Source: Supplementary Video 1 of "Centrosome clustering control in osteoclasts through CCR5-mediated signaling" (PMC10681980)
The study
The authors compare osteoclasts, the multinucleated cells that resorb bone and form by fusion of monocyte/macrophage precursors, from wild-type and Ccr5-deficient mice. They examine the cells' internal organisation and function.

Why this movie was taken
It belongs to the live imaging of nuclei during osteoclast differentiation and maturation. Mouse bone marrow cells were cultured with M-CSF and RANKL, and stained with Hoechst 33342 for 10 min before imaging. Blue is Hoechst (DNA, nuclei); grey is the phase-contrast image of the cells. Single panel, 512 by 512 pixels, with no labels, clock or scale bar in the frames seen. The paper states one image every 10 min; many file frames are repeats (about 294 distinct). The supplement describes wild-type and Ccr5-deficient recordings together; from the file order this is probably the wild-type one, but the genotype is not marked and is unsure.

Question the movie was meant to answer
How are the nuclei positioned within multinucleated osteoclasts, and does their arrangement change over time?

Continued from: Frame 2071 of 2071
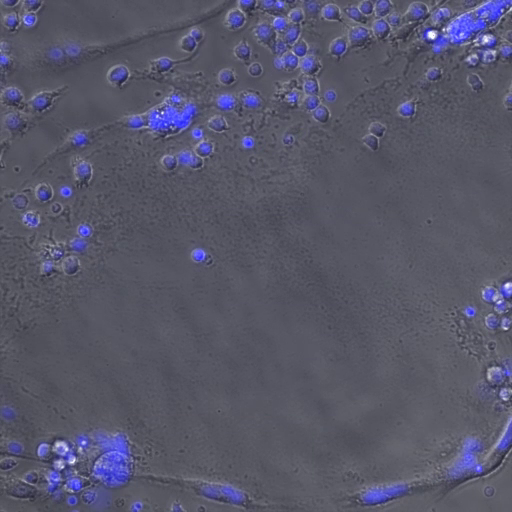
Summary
The osteoclast is a shared cytoplasm in which nuclei remain separate but are moved by local forces. Over roughly 34 hours (207 distinct images at 10 min each), it took in a vacuolated mononuclear cell and then a four-nucleus neighbour within about two and a quarter hours, and probably a single round precursor at about 8 hours; the new nuclei at first stayed out of the long band. From about 10 to 15 hours, regional flow carried a packed inner cluster toward the upper margin, which it joined between about 16 and 17.5 hours. Nuclei then slid along that edge, crowded into a V at the notch by about 24 hours, spilled inward, returned, and spread into a thin, nearly continuous upper file by about 32 hours. At about 33 hours the upper margin tightened into a cable and parted within ten minutes, and the remaining nuclei clumped along the lower rim. Actomyosin tension probably drives the flow and contraction, while cortical or microtubule attachments probably retain nuclei at the edge; the movie labels neither. Most round cells above the osteoclast stayed separate.

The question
The movie answers partly. Nuclear arrangement clearly changes: scattered groups and a band (frame 1) give way to a compact inner cluster (611), its arrival at the upper margin (1071), a V at the notch (1451), a nearly continuous upper file (1931) and dense rim clumps (2071). The nuclei therefore tend to gather peripherally, leaving the centre almost nucleus-free, but they slide, spill inward and never settle. A complete ring is never seen, partly because the cell extends beyond the field. The final clumping accompanies collapse, so it is not evidence of mature organisation. A second recording from the paper, also unmarked for genotype, shows an osteoclast holding most nuclei in interior clusters until it too collapses. The movie cannot establish mechanism, and one cell of uncertain genotype cannot show what CCR5 does.

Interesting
First, the nuclei-loaded margin contracts and breaks within about two hours (frames 1931–2071), and single nuclei then brighten without stacking. Death is most likely: the supplement says imaging ran until apoptosis, and the second recording ends with similar retraction and brightening. Division into smaller cells, reported in vivo [PMC7938889] and in culture [PMC3349023], or light and Hoechst toxicity, is not excluded. I am confident of the collapse, moderately of death, and not of its trigger. Membrane and caspase reporters, longer imaging and reduced or no Hoechst illumination would separate these.

Second, the inner cluster travels as one unit for hours, briefly forming a rosette, then disperses at the edge (611–1071). Nuclei may be temporarily coupled through microtubules, which in osteoclasts are organised by both centrosomes and nuclear envelopes [PMC12863296]. The co-movement is clear; the coupling mechanism is a guess. Live tubulin and centrosome labels with acute nocodazole or dynein inhibition would test it.

Third, some round cells move with the underlying nuclei, suggesting cortical flow, though others diverge and probably crawl, and at least one appears to fuse. My confidence is moderate. Inert surface beads, an actin reporter and blebbistatin would distinguish flow from crawling and test myosin's role.

